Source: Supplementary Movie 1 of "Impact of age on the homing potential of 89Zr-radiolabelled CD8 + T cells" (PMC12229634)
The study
The authors radiolabel human CD8+ T cells from young and older donors, follow them in mice by PET, and use culture assays to examine the movement of T cell subsets.

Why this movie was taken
It is part of an in vitro transmigration assay. CD8+ T cells of one subset were placed on a monolayer of human umbilical vein endothelial cells (HUVEC) pre-treated with TNF-α and IFN-γ for 24 h; non-adherent T cells were removed after 8 min. The subset is probably effector memory (EM), but the file order does not exclude the companion movie of EMRA cells (effector memory cells re-expressing CD45RA). Single panel, brightfield, x10 objective, no fluorescent marker. Coloured dots and lines are ImageJ tracks of six selected cells; colour only tells the tracks apart. One frame every 30 s for about 30 min (64 frames). No clock or scale bar is visible; donor age is not stated.

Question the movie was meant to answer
How do T cells of this subset move on stimulated endothelium, and how far and how fast do the tracked cells travel?

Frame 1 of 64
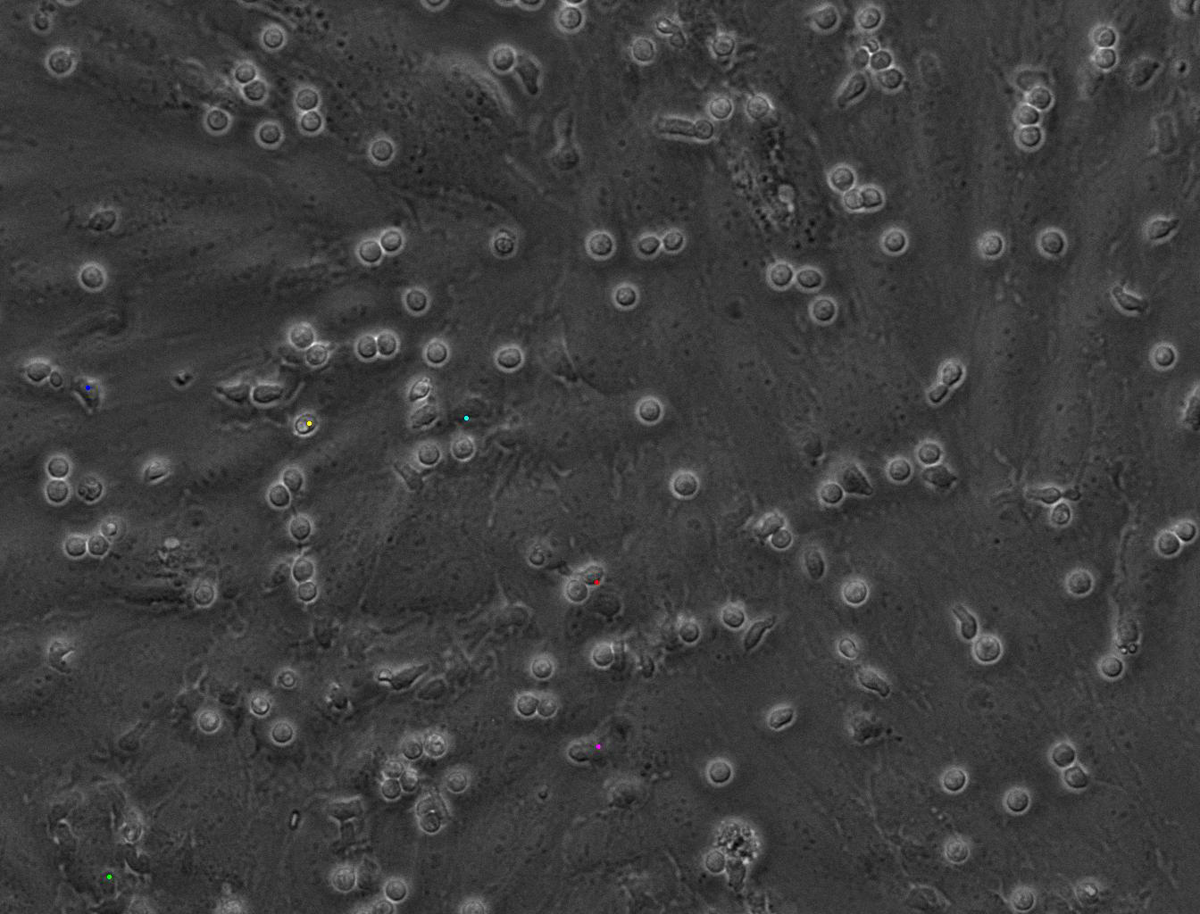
CD8+ T cells have settled on a HUVEC monolayer that stands in for an inflamed vessel wall, here without flow. In other work, TNF-α and IFN-γ make endothelium display adhesion molecules such as VCAM-1 and ICAM-1 along with chemokines such as CXCL9-11. Chemokine signalling through CXCR3 activates T cell integrins (VLA-4, LFA-1), so the cell arrests, polarises with an actin-rich front and trailing uropod, crawls, and may squeeze through the monolayer. The experiment asks how far and how fast one subset, probably effector memory, travels on this surface; six cells are marked for tracking.

The T cells that stayed after the wash are already at different stages. Many are still round with a bright halo, singly or in pairs and short chains, so they sit on the apical surface and have spread little. Others are elongated or wedge-shaped, which fits polarisation and the start of crawling. A few are flat, dark and almost without a halo, including the tracked cell near the centre-left cluster; in such assays this look usually means a cell beneath the endothelium, so some had probably crossed before filming began. The HUVEC themselves are thin and spread, with their borders barely resolved. One frame cannot show who is moving.

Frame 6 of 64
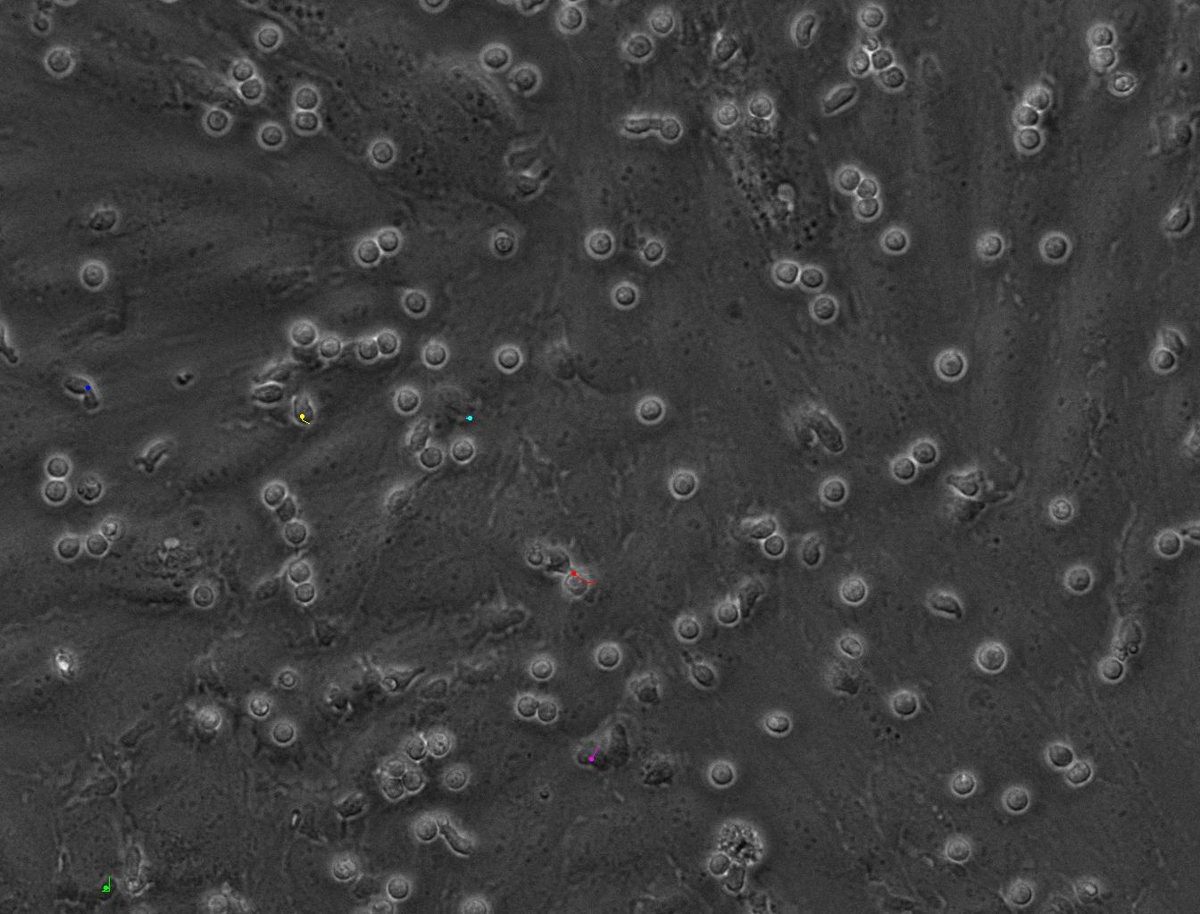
The CD8+ T cells have divided into crawlers and cells that stay put, and without flow that displacement must be largely self-driven. Over about 2.5 min most round, bright-haloed cells hold their positions, so they have arrested but not begun to migrate. Elongated and dark cells do travel: one left its round partner and covered roughly three cell diameters to meet another crawler, while a wedge-shaped cell near the centre-right moved about two. Another worked its way around a stationary round neighbour. Probably actin growth at the front and myosin contraction at the rear drive this, with integrins repeatedly gripping and releasing.

Shape is reversible. The tracked cell in the left-hand cluster has stretched from round to polarised, whereas two elongated cells on the right have rounded up with halos, so polarisation does not commit a cell to crossing. The flat, dark tracked cell near the centre-left barely moves, which fits a sub-endothelial position but does not prove it.

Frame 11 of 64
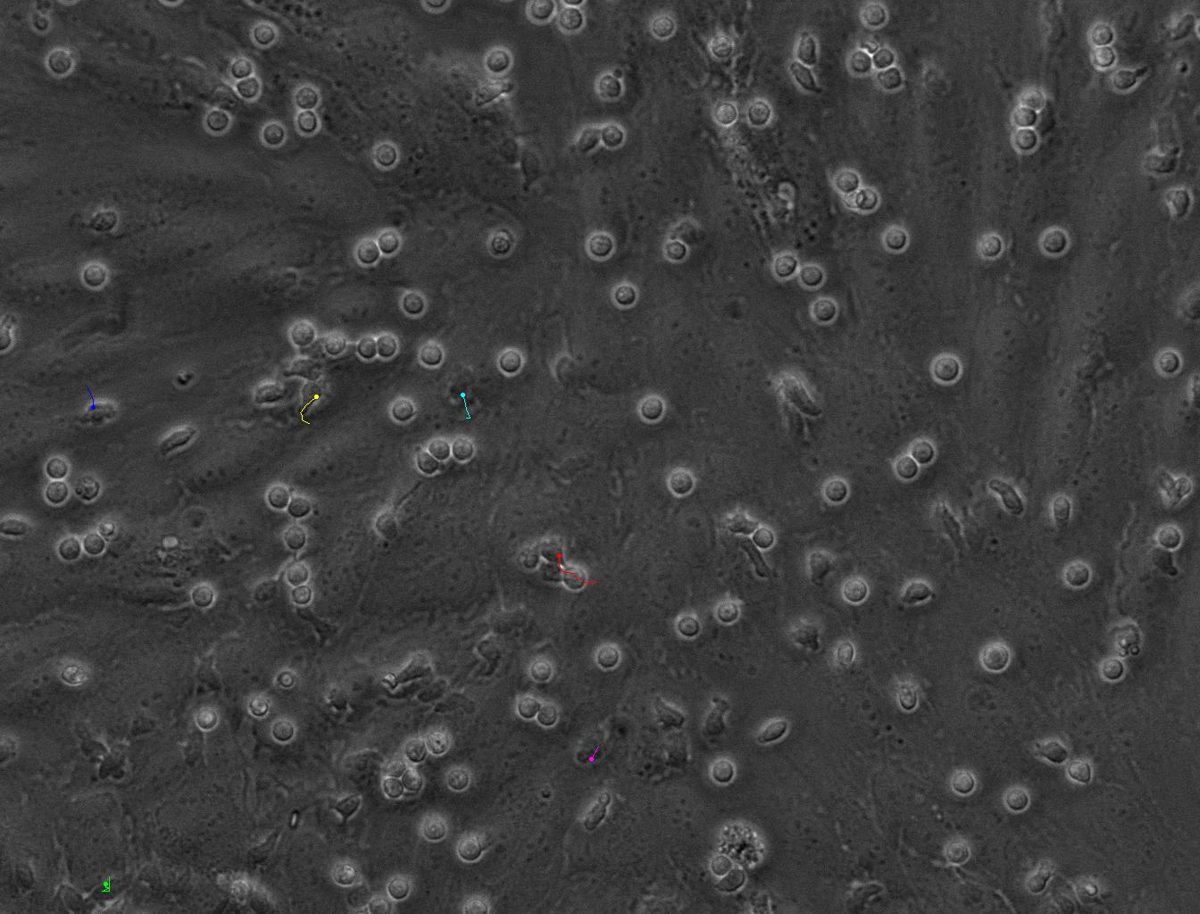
More arrested CD8+ T cells are now polarising, so chemokine-triggered activation probably continues well after the wash and is not synchronous. Several formerly round, haloed cells on the right have become oval or wedge-shaped almost in place, which suggests that shape change precedes travel. Above the centre, an oval cell flattens beside its round neighbour and loses its halo within about a minute, while two overlapping crawlers near centre-right separate, and one briefly rounds up, then spreads into a long, dark form within about 30 s. Either may be the start of crossing, but spreading on the apical surface would look similar. Toward the top, a polarised cell and its round partner shift together by more than two cell diameters, so a round cell can probably be towed without crawling itself.

Four tracked cells each end roughly one diameter from their previous position; the other two hardly move. The flat, dark cell near centre-left is now among the movers, correcting my impression of a stationary cell: if it is sub-endothelial, it still crawls there.

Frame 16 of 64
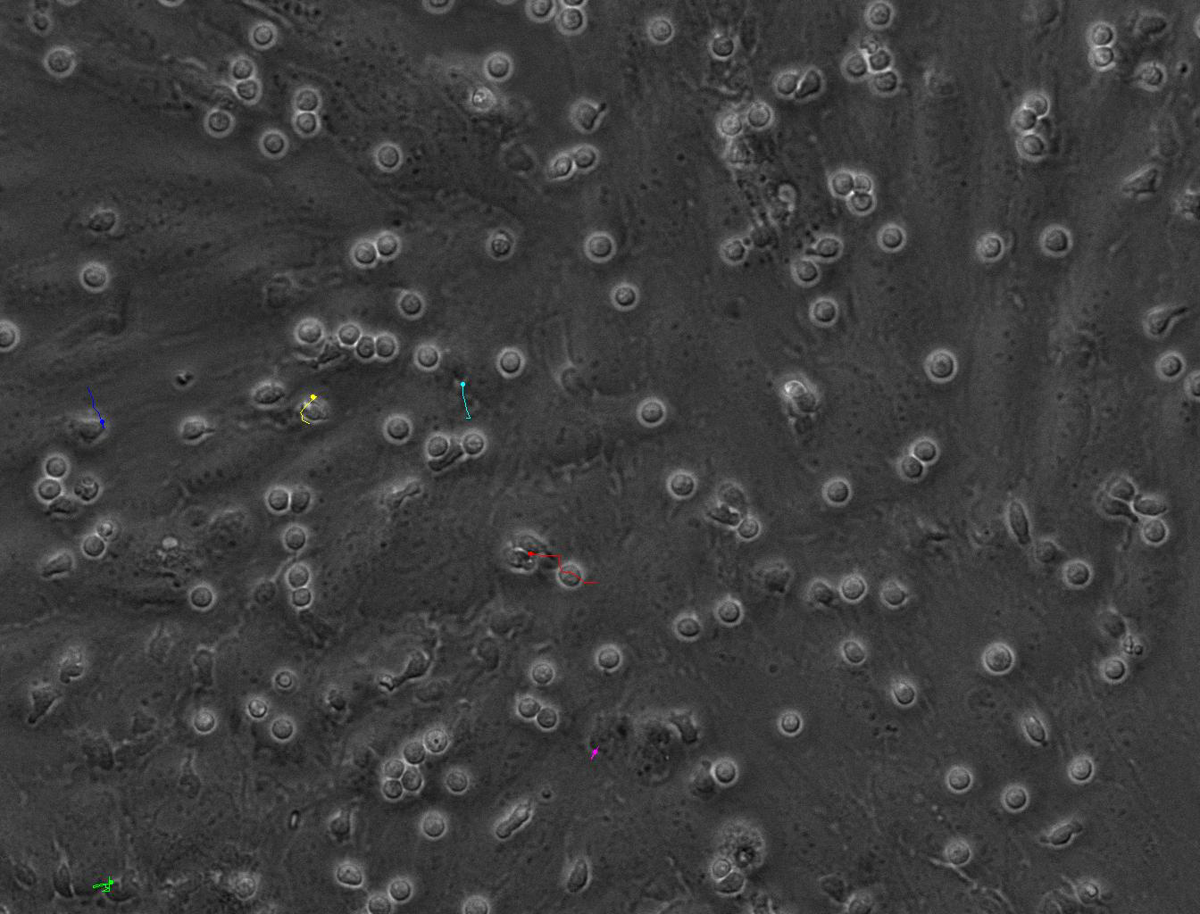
The CD8+ T cells are alternating between crawling and arrest rather than advancing steadily toward crossing. On the right, at least two elongated cells have become round and haloed again close to where they were, and a third rounded only briefly before flattening, so the polarisation I took as continuing activation was partly transient. Probably their integrin grip and leading-edge actin were not sustained.

Towing now looks firmer. Above the centre, the cell that had already flattened and lost its halo crawls away from its round neighbour, and the round cell follows on a narrow bridge for nearly three diameters in 2.5 min. The flat cell may be passing under the endothelium, but a still-connected, travelling partner could equally mean both remain apical. Another mixed pair nearby also shifts together. In the triplet near the centre-left, one cell spreads and wriggles along its two round neighbours, which end farther apart.

Among tracked cells, one advances more than a diameter; the others move less, and one near the lower left doubles back, so path length exceeds net displacement.

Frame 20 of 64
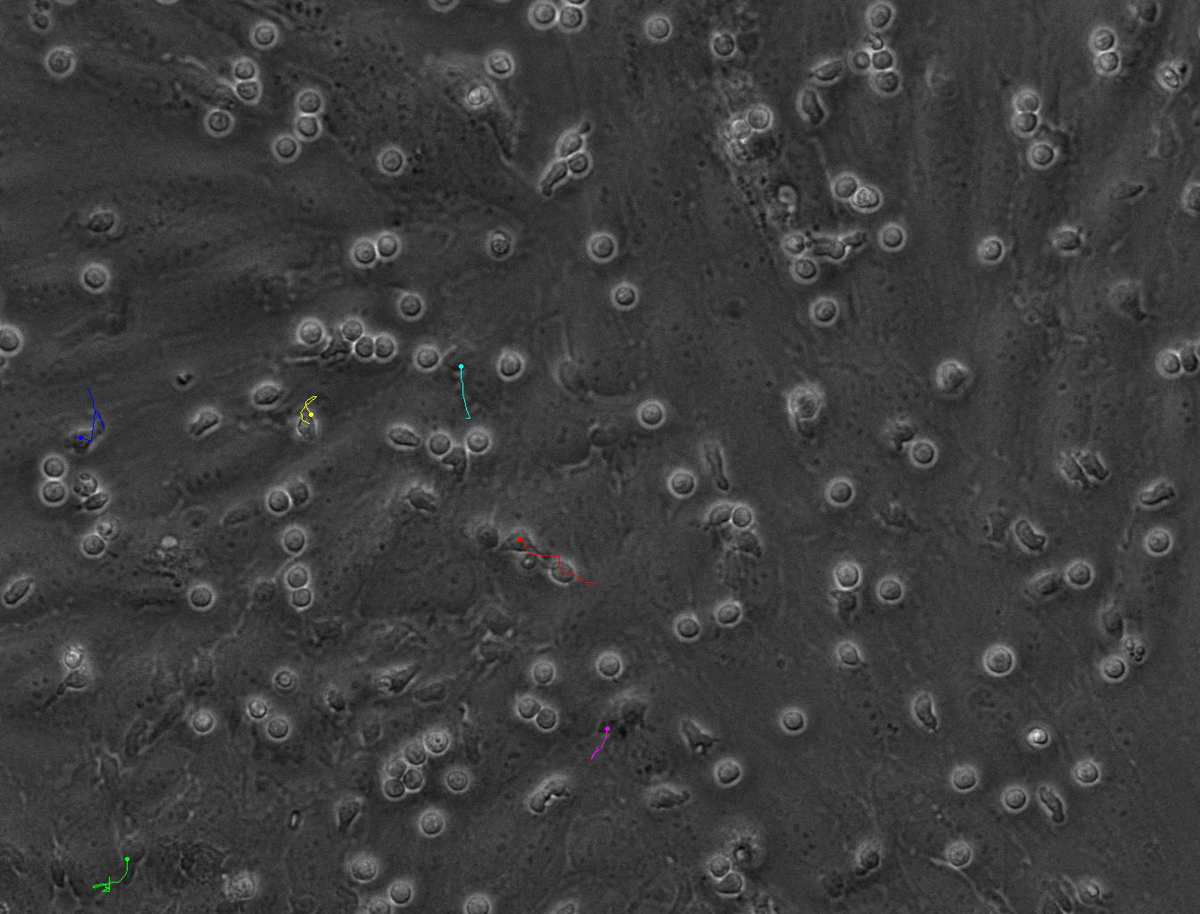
Several CD8+ T cells on the right now flatten and lose their halo, the best candidates so far for crossing. An elongated cell near the edge spreads into a faint, irregular fan within about 1.5 min, and one member of a pair near centre-right does the same. Probably actin-rich lamellae are pushing between or through endothelial cells, although thin apical spreading remains possible without a view in depth. The pair's round partner stays behind, so towing is not inevitable: contacts can release as a cell spreads.

A four-cell cluster on the right also breaks up. Two cells flatten and travel together, one elongates, and the round member stays. Two other haloed cells begin to deform only at the end, so activation is still staggered; meanwhile an elongated cell lower right becomes compact and bright within about 30 s.

Most tracked cells move about a diameter or less. The lower-left one that doubled back now heads off on a new course, while another retraces its path, fitting intermittent, turning search.

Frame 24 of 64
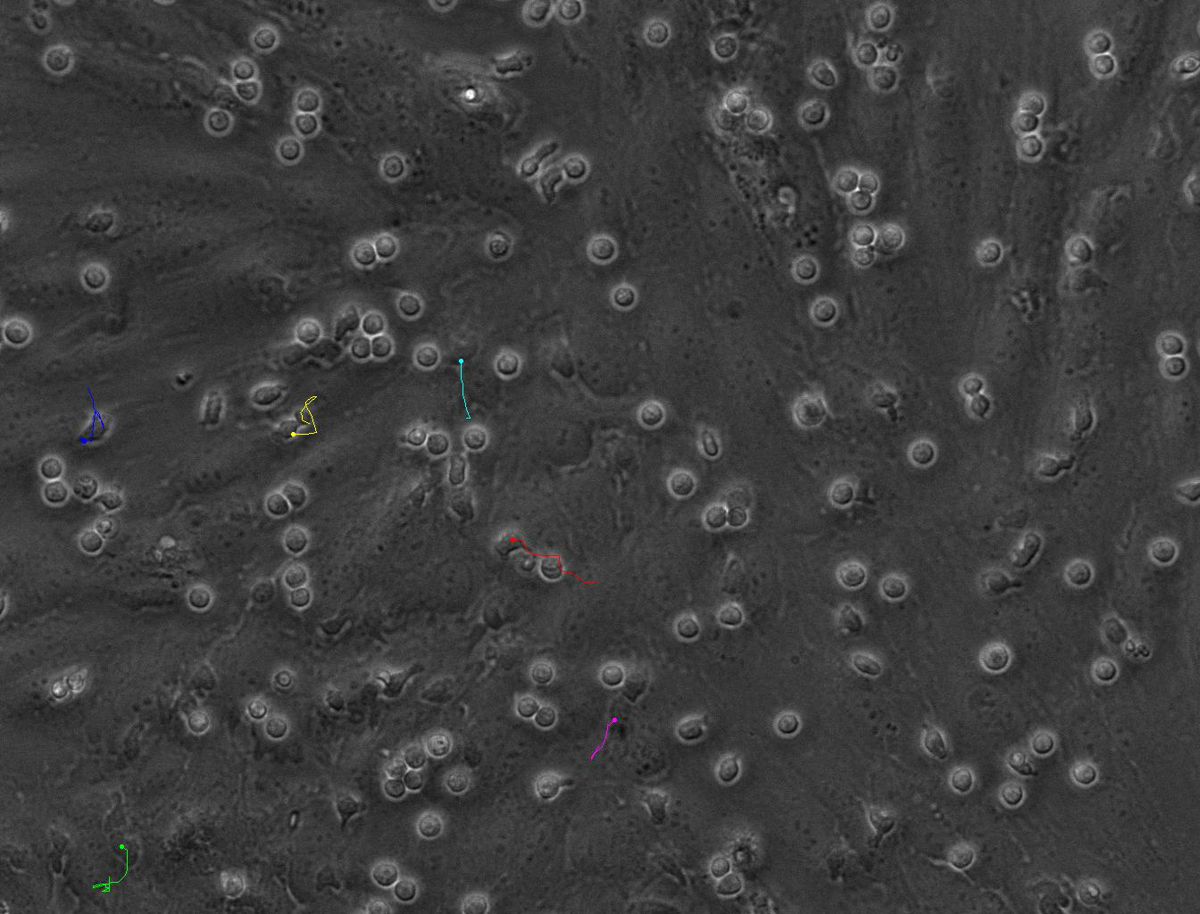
CD8+ T cells on the right remain split between spreading and retracting, and the strongest crossing candidate gains support. The faint fan-shaped cell glides toward a polarised neighbour and fades almost into the endothelium as that neighbour rounds up. Sub-endothelial crawling probably explains this, though a very thin apical cell could look alike.

T cell contacts keep changing. The dark cell near centre-right leaves its stationary round partner, and the flattened pair that had travelled together parts, one cell moving about two diameters away. An elongated cell above centre-right compacts beside round neighbours, showing again that polarisation is reversible.

One round cell on the right becomes a dumbbell of two unequal lobes within about 1.5 min. It began with a single outline, so one cell constricting, by pushing out a large protrusion or squeezing through an endothelial pore, is likelier than two stacked cells sliding apart; nothing shows that it is dividing.

Tracked cells mostly pause, with displacements of about half a diameter or less. Only the left-cluster cell goes farther, just over one diameter, with a sharp turn.

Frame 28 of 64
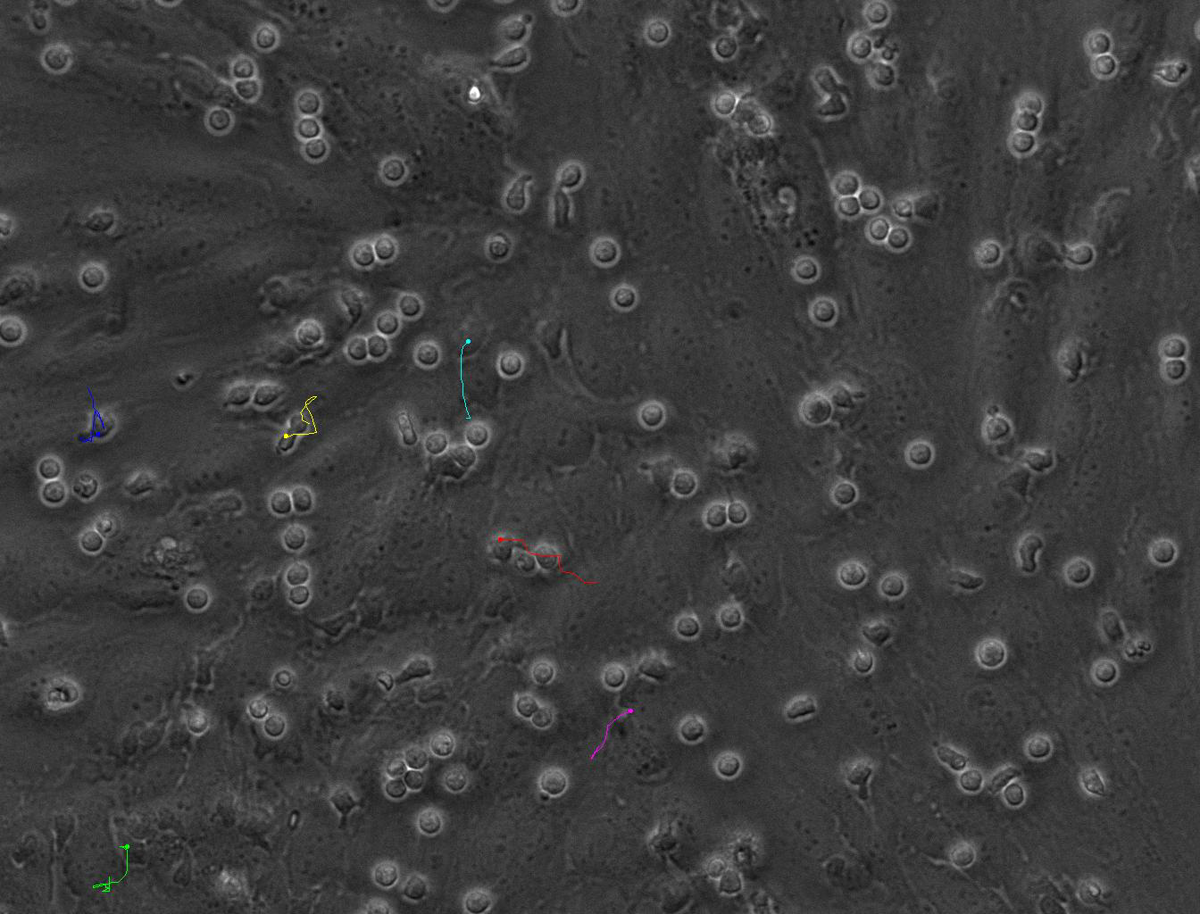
Several CD8+ T cells now flatten while still joined to haloed partners by thin strands, so spreading and detachment overlap. On the far right, the faint fan reaches its rounded neighbour, overlaps it within about a minute and emerges beyond it as a flat, dark disc, still tethered by a narrow neck that draws the haloed cell into a teardrop. Both bodies were distinct before they met, so this is contact between two cells, not one cell halfway through an endothelial pore; whether the flat one passed on or under the endothelium is unresolved.

Near centre-right, one cell leaves its pair and becomes a diffuse fan, while the two round cells stay behind. An elongated neighbour loses its halo within about 30 s and merges visually with that fan.

The dumbbell's upper lobe shrinks until essentially one cell body remains with a small knob, which fits a retracting protrusion or a constricted cell.

Higher on the right, a group of six reshuffles as one cell spreads and moves outward, with round cells shifting alongside, again consistent with towing. All tracked cells move a diameter or less, and the one at far left turns back.

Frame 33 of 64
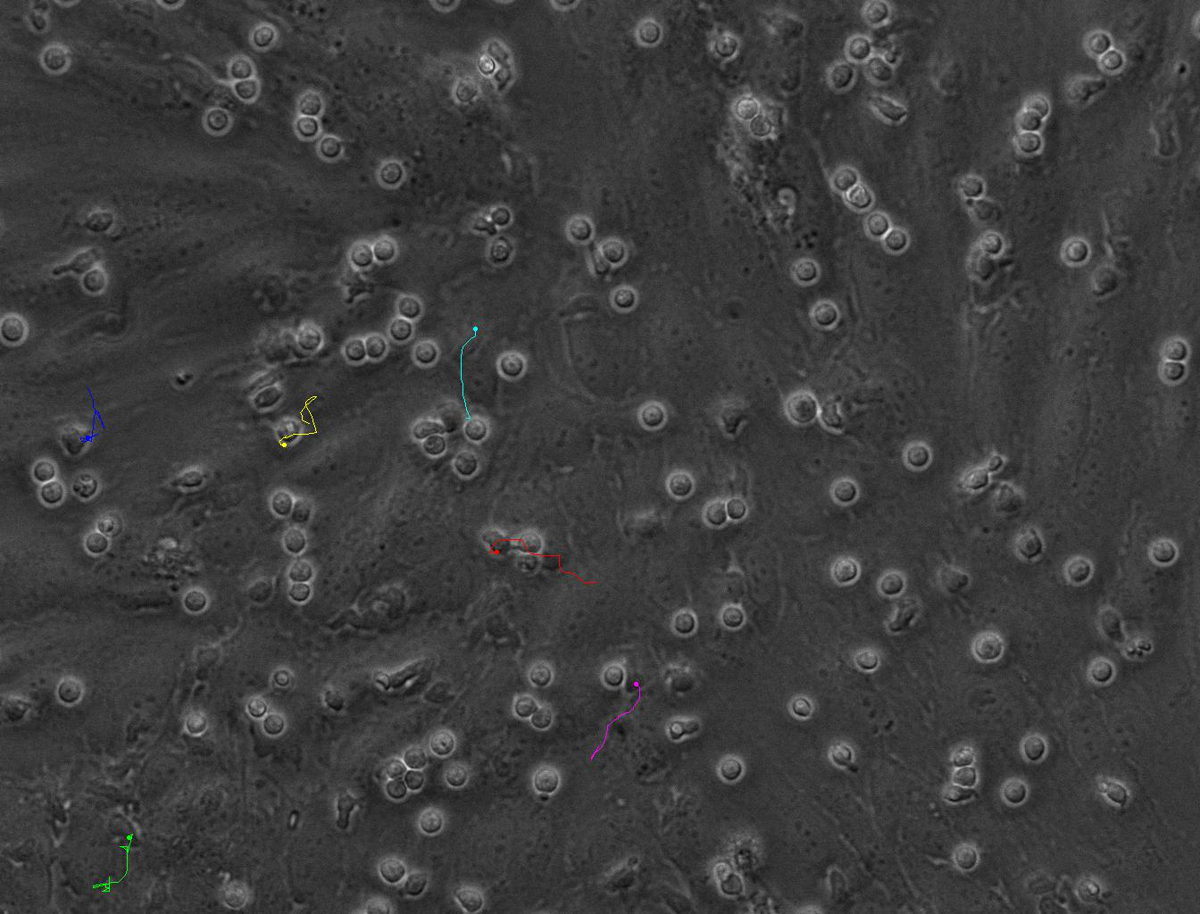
Crawling CD8+ T cells now give the clearest examples so far of pulling passive partners. Above the centre, a flat cell advances with its round companion trailing by about two diameters, until the crawler contacts another round cell that has hardly moved. Higher on the right, a flat cell and haloed partner leave their group together by a similar distance. Cell-cell adhesion presumably transmits the crawler's pull.

Near centre-right, the diffuse fan resolves into two overlapping cells. One narrows into a wedge and moves about one and a half diameters away. The other, probably the elongated cell that had lost its halo, is left as a leaf-shaped outline so thin that it almost disappears, and it creeps up to the round pair. It is the best crossing candidate so far; in another T cell assay, cells under the endothelium also crawl in a flattened form (PMC5810271). A flat neighbour slips around its round partner, possibly beneath it, and fades as it moves off.

On the far right the narrow neck parts within about a minute, the haloed cell rounds up where it was, and the flat cell joins the next round cell.

Tracked cells move about a diameter or less; the left-cluster cell rounds up and barely advances.

